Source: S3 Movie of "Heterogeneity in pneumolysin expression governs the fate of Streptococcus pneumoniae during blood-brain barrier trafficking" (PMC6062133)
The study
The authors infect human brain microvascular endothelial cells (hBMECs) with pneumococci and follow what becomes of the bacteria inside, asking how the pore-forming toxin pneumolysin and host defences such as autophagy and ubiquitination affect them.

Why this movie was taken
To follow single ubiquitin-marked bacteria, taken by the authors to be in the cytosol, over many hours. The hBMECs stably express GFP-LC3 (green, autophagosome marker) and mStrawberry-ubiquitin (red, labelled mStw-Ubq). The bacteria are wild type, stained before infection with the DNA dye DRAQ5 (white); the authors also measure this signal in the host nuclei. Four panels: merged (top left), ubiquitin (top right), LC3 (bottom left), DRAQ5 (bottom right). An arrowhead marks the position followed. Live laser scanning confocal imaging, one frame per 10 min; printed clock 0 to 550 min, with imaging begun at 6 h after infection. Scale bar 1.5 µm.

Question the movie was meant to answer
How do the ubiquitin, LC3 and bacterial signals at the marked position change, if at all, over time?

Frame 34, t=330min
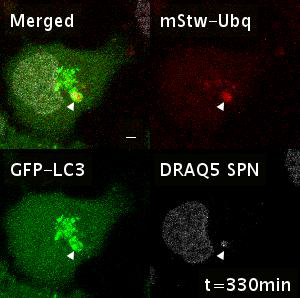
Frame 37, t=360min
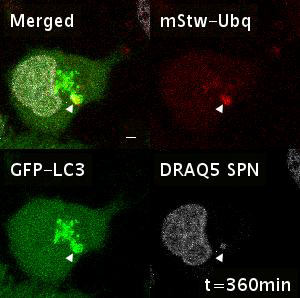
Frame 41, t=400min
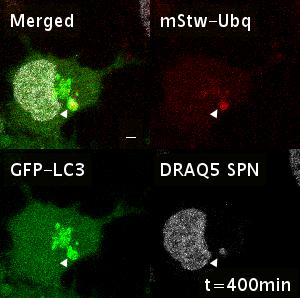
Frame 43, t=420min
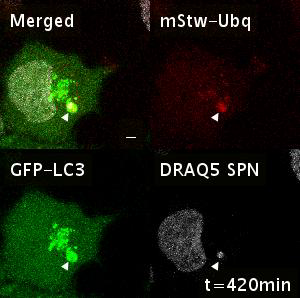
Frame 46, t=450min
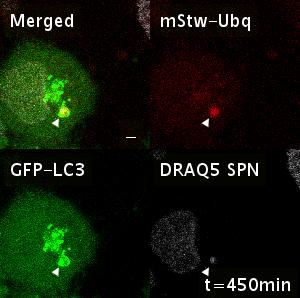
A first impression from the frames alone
Host nucleus shows a reversible DRAQ5 pulse: late onset, several-fold rise, then return to baseline. Seen: nuclear DRAQ5 is flat until about 300 min, rises from 310 min, peaks near 400 min, drops by over a third in the next 20 min and is back to its old level by about 490 min. The bacteria, not the cells, were stained, so the dye must have moved. The marked bacterium's main loss came hours before and looks too small to supply it. The fast fall is as unexplained as the rise, since DRAQ5 normally binds DNA tightly. Inference: a burst of dye from other lysing bacteria or a storage compartment such as lysosomes, followed by active removal. Brain endothelium is known to express ABC efflux pumps such as ABCG2, which exports the related anthraquinone mitoxantrone. Whether a pump acts on the dye here is a guess.

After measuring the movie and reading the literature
Two host nuclei brighten and fade, out of step
In one film of cells infected with dye-stained bacteria, the nucleus of the followed cell became about nine times brighter on the display in the DNA-dye channel over 90 minutes and then faded, and the one neighbouring nucleus that could be measured did the same about half an hour later on average; why is untested.

What would decide the cause is missing: no histone marker, z-stack, uninfected dye-dosed cells, inhibitors or raw intensities. The finding is therefore a confirmed observation with an inferred cause.

The bacteria, not the host cells, were stained with DRAQ5. Yet in S3, 2 of 2 measurable nuclei brighten and fade. The focal nucleus stays near 9 display units for five hours, climbs almost linearly from 310 min to 85 at 400, loses 36% in 20 min and reaches 14 at 490. The true fold is unknown because dark pixels are clipped. The neighbour, partly in frame, starts at about 280, peaks near 430 and is back to about 13 by 550. At 400-430 min one halves while the other rises, so laser, detector or display changes cannot explain it. In S4, 0 of 4 nuclear areas complete a pulse by 240 min; two rise and partly fall, one rises and stays, one is flat or falling. The pulse is thus a two-nucleus, one-movie result.

The best reading, at about 55%, is dye moving into and out of each nucleus. Nuclear outline, edge and LC3 sharpness are stable. Summed signal rises about sevenfold while nuclear area falls 15%. A very faint signal outside the nucleus is higher during the rise than the fall, which fits inflow but lies near the display floor. The marked bacterium holds about one twentieth of the nuclear gain, so any source lies elsewhere.

Several measurements go the other way. The focal cell contracts as the signal rises and re-spreads as it falls, so a change in chromatin or dye brightness remains possible at about 25%; an earlier contraction without a pulse weakens this. The bacterium itself brightens from 56 to 98 between 360 and 420 min and fades by 450. That could be dye recapture or a small shift in plane, so focus keeps about 12%. An efflux pump is untested; the nearest paper opened, PMC5381900, concerns other DNA dyes in flow cytometry.

The source text read does not mention the pulse. Fig 5, which shows this experiment, includes the brighter nuclear edge at 360 and 420 min, and 5B plots bacterial over nuclear signal as a smooth line near 1.35. The movie instead gives a fall from 7.1 to about 0.9 and a recovery to 2.2. The plotted reference cannot be this displayed nucleus frame by frame, whatever its origin. What stands is modest but useful: in this movie, host nuclei were not a stable reference for DRAQ5.

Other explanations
1. Change in dye brightness or DNA accessibility without transfer, about 25%. For: focal cell area falls 10,800 to 7,550 px as signal rises (300-400 min) and jumps to 8,500 at 410, when it starts to fall; r -0.55 over 250-550 min. Against: an equal apparent contraction at 0-130 min brought no rise (area there is a threshold estimate and may include touching cells); nuclear area loss is 15%. Not excluded. 
2. Focus or choice of optical section, about 12%. For: the bacterium brightens and fades about 20 min after the nucleus, and the authors took optical sections. Against: outline, edge profile and LC3 sharpness stable; two nuclei out of phase. Diffuse GFP and ubiquitin are weak focus markers. 
3. Laser, detector gain or display scaling, about 2%. Against: opposite trends of two nuclei in the same frames; empty background flat. 
4. Dying or leaky cell, about 4%. Against: GFP retained, cell re-spreads, signal reverses; MTT viability of wild-type-infected cells equals uninfected (S1B), a population result only. 
5. Marked bacterium as sole source: rejected, too little signal. 
6. Shared dye pulse in the medium: may explain both onsets, insufficient for the opposite trends (remaining probability, about 2%, for this as sole cause).

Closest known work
Nearest opened: PMC5381900 (passages read). Same: it states that DNA dyes Hoechst and DCV are exported by ABCG2 and that cells differ in dye clearance over time. Differs: flow cytometry, JC1/Hoechst, no infection, no pulse in a single nucleus; no DRAQ5 passage seen. PMC6339324 (opened): DRAQ5 has weak cytosolic signal and is said not to brighten on binding DNA, which favours dye amount over rival 1; no time course. PMC6062133 (opened): source, pulse not reported. PMC5073074 (opened): live dyes for intracellular Orientia, no match for DRAQ5 or transfer. PMC3497329 (opened): histone displacement review, no DRAQ5 passage. PMC4635527, PMC6121443, PMC5962532, PMC4359223 (abstract only): reversible chromatin compaction, dye lifetime, DNA-dye toxicity, lysosomal drug storage. What is left as new: a reversible, out-of-step DRAQ5 change in two infected-culture nuclei; 10 searches found no report, which is not proof of absence.

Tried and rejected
Gain change (opposite trends). Area compaction as sole cause (summed signal also rises about sevenfold). Marked bacterium as source (about one twentieth of the gain). Contraction as sufficient cause: weakened, not rejected. Mean-variance estimate of display offset: not relied on (clipping, compression). Tracking in checks drifted; bacterial values come from checks, except the 0-min total of a check. In a check early positions (0-200 min) and 540 min are unreliable and not used. Nuclear masks at 0-20 min are cut by the search window. The S4 right area holds overlapping nuclei with changing texture, so its partial fall may be focus. My first draft said the bacterium showed no change and no cytoplasmic signal was resolved; a check corrected both.

